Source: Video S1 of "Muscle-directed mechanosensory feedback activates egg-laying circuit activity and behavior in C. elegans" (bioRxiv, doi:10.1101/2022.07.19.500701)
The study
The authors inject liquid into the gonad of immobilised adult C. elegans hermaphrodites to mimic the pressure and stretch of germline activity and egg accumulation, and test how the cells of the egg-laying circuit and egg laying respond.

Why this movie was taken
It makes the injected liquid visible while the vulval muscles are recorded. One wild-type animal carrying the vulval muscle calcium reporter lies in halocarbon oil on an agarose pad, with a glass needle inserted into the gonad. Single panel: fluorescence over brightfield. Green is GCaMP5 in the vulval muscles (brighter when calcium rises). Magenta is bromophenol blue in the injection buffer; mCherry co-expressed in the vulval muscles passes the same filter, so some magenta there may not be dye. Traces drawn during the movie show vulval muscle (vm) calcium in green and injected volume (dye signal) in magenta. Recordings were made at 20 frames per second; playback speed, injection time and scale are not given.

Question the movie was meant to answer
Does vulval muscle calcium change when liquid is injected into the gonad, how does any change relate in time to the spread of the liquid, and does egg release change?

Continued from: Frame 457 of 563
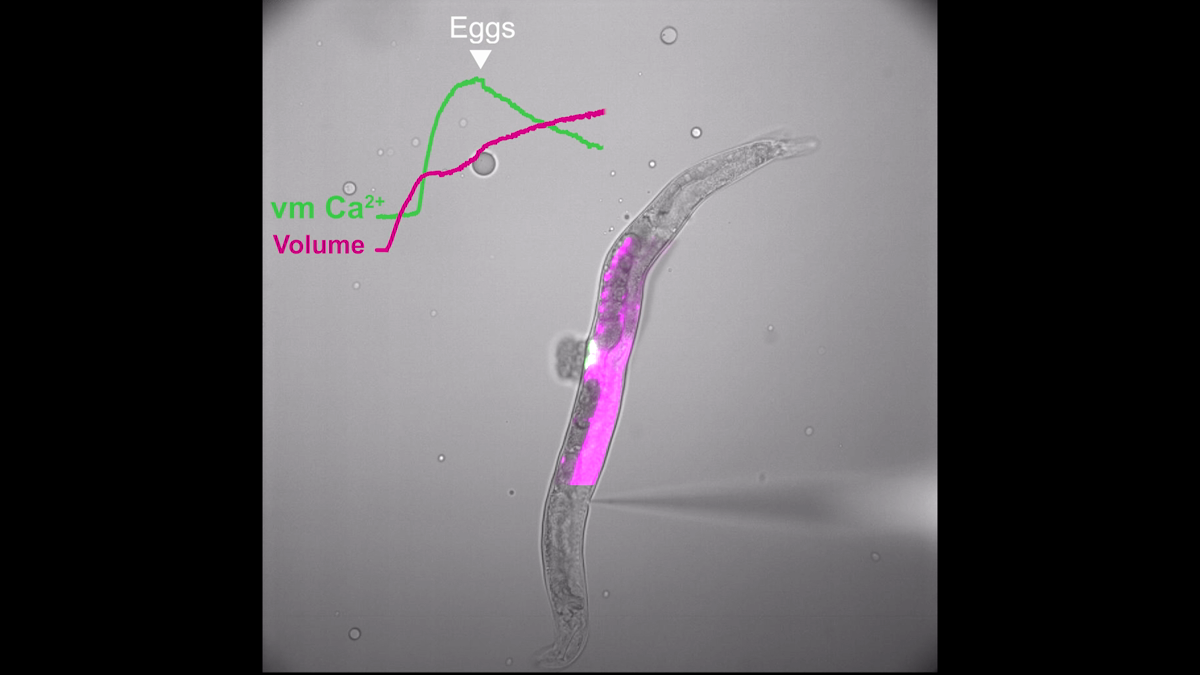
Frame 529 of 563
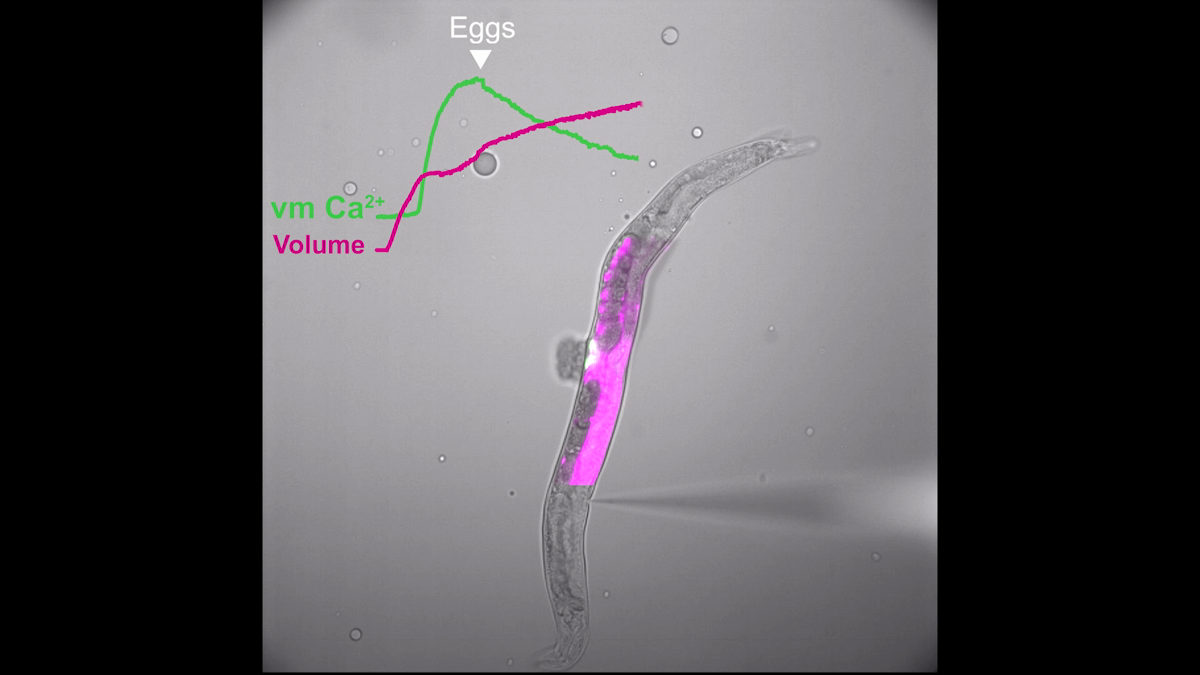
The vulval muscles are still winding down, but more gently, and they remain partly active. After a small dip early in the interval, their GCaMP5 trace falls more slowly and is nearly flat at the end, at about two fifths of its peak rise. It could be approaching a raised level, though the flat stretch is too short to be sure. The muscle patch narrows and breaks up slightly as GCaMP5 dims against the dye and mCherry beside it.

The volume trace keeps rising at about the same slow rate as before, with most of the added dye again among the embryos beyond the vulva, so liquid is still spreading through the uterus even if little enters from the needle. Persistent load may sustain the remaining calcium, but slow clearance from the muscle would look similar. Embryos on both sides of the vulva hold their places, the laid pair is unchanged and no new egg appears. The uterus therefore stays loaded while muscle drive is probably too weak, or too poorly coordinated, to reopen the vulva.

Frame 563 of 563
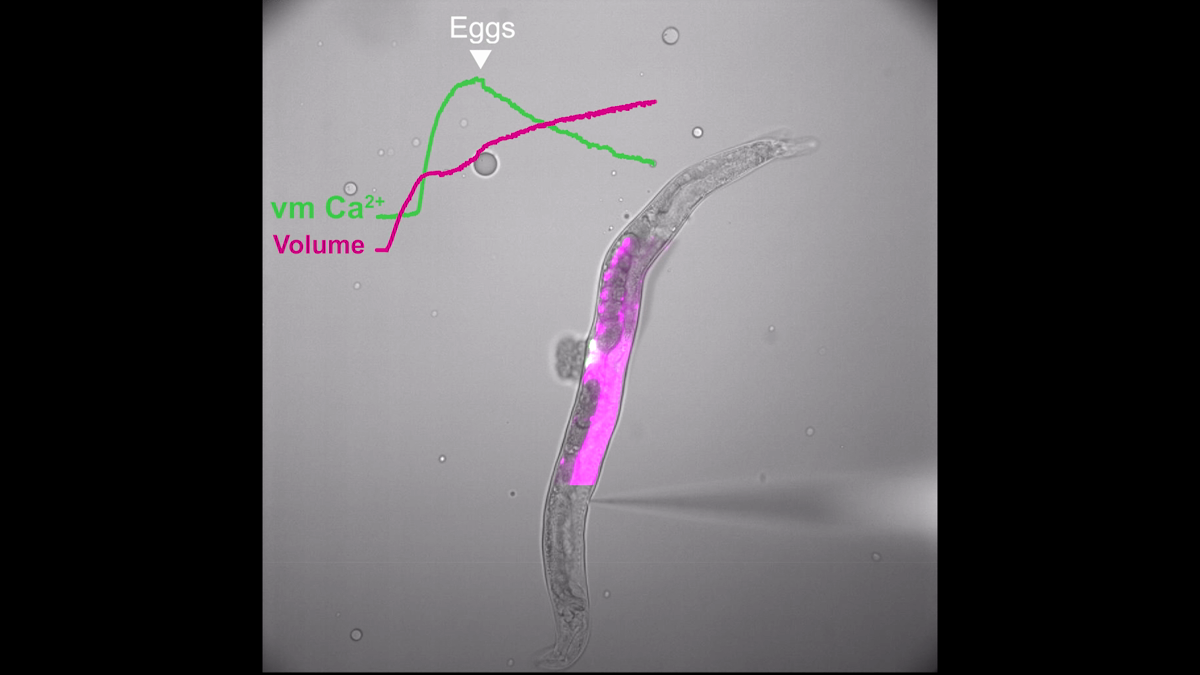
The vulval muscles end the movie still partly active and still slowly relaxing. Their GCaMP5 trace slips a little further, to just under two fifths of its peak rise, so the near-flat stretch I noted before was not yet a stable raised level. The volume trace gains only a little in this short interval, and bromophenol blue keeps the same distribution around the embryos. The system is therefore close to steady: the uterus stays loaded, the retained embryos hold their places and no further egg emerges. Slight flexing of the body on the needle side is probably body-wall muscle and brings no vulval response.

Across the movie, this animal's muscles answered filling after a delay, released embryos at peak calcium, then declined while the uterus stayed full of dyed liquid. That fits a stretch-triggered state which adapts, is inhibited, is locally relieved by release, or fades once stretch stops building. One animal without a no-injection control cannot separate these, or tell whether HSN and VC were needed.

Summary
The uterus stores embryos until the vulval muscles open the vulva. In this animal, injected liquid loaded that system, and the muscles responded after a delay. Times are frame numbers; every sixth frame repeats, as 20 images per second shown at 24 would, so 24 frames are probably about one second. At frame 1 the uterus held embryos and GCaMP5 was quiet. Dye entered view at about frame 20, the volume trace turned up about ten frames later, and embryos crowded beside the vulva by frame 39. Liquid passed midbody by frame 83, probably through the uterine lumen. Muscle calcium rose steeply from about frame 85, filled the muscle group by about frame 110 and approached a plateau by frame 197. At least two embryos came out near peak calcium, at about frames 205 and 215. Calcium stepped down at release, then declined to just under two fifths of its peak rise by frame 563. The volume trace kept rising, but after about frame 100 the needle-side pool stopped growing and the new dye appeared beside the vulva and among the embryos beyond it, so the late rise is at least partly redistribution. No further embryo emerged. Stretch-triggered excitation, followed by local relief, inhibition, adaptation or simply the end of fresh stretch, would fit; the movie does not identify the cause.

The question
Partly answered. Vulval muscle calcium clearly changes after injection: it is nearly flat through early filling (frames 39–83), rises strongly by frame 125 and stays high through frame 197. The steep rise begins just after liquid has passed midbody, some 65 frames after dye first appears and while volume is still climbing, so calcium follows liquid spread with a lag. Egg release also changes, from none to at least two embryos by frame 241, at the calcium peak. Both responses are transient, although dyed liquid stays in the uterus. One animal, without a mock injection or long baseline, cannot prove that stretch is the cause or exclude spontaneous activity. Companion recordings of other animals help: with the L-type channel blocker nemadipine, injection gives only a very small muscle calcium rise, so the response is probably active excitation; and HSN calcium rises only after eggs have come out, which argues against HSN as the trigger.

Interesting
1. Calcium steps down as embryos leave, then falls while the volume trace rises (frames 205–563). Local stretch relief, uv1 inhibition, adaptation or a halt in fresh filling could explain this. In a companion control animal, muscle calcium declined slowly after the injection pulse with no egg visible, so release is probably not required for the decline. The divergence is clear; its cause is uncertain, and bleaching may contribute. Hold pressure constant, block release, silence uv1 and measure bleaching without injection.

2. Early crowding by needle-side embryos evokes no clear calcium response; the rise follows liquid passage beyond the vulva and starts in the muscle part farther from the needle (frames 39–110). Muscles may need stretch on both sides, or simply more total stretch. Confidence is low. Inject each arm at different rates and image each muscle separately, with and without HSN or VC.

3. High, shared calcium lasts about 90 frames before release, and nearby embryos later stay inside. Embryo alignment or vulval opening may limit release beyond muscle excitation. The delay is clear; the explanation is moderately likely. Image the vulval lips at high magnification while activating the muscles optogenetically at different egg loads.

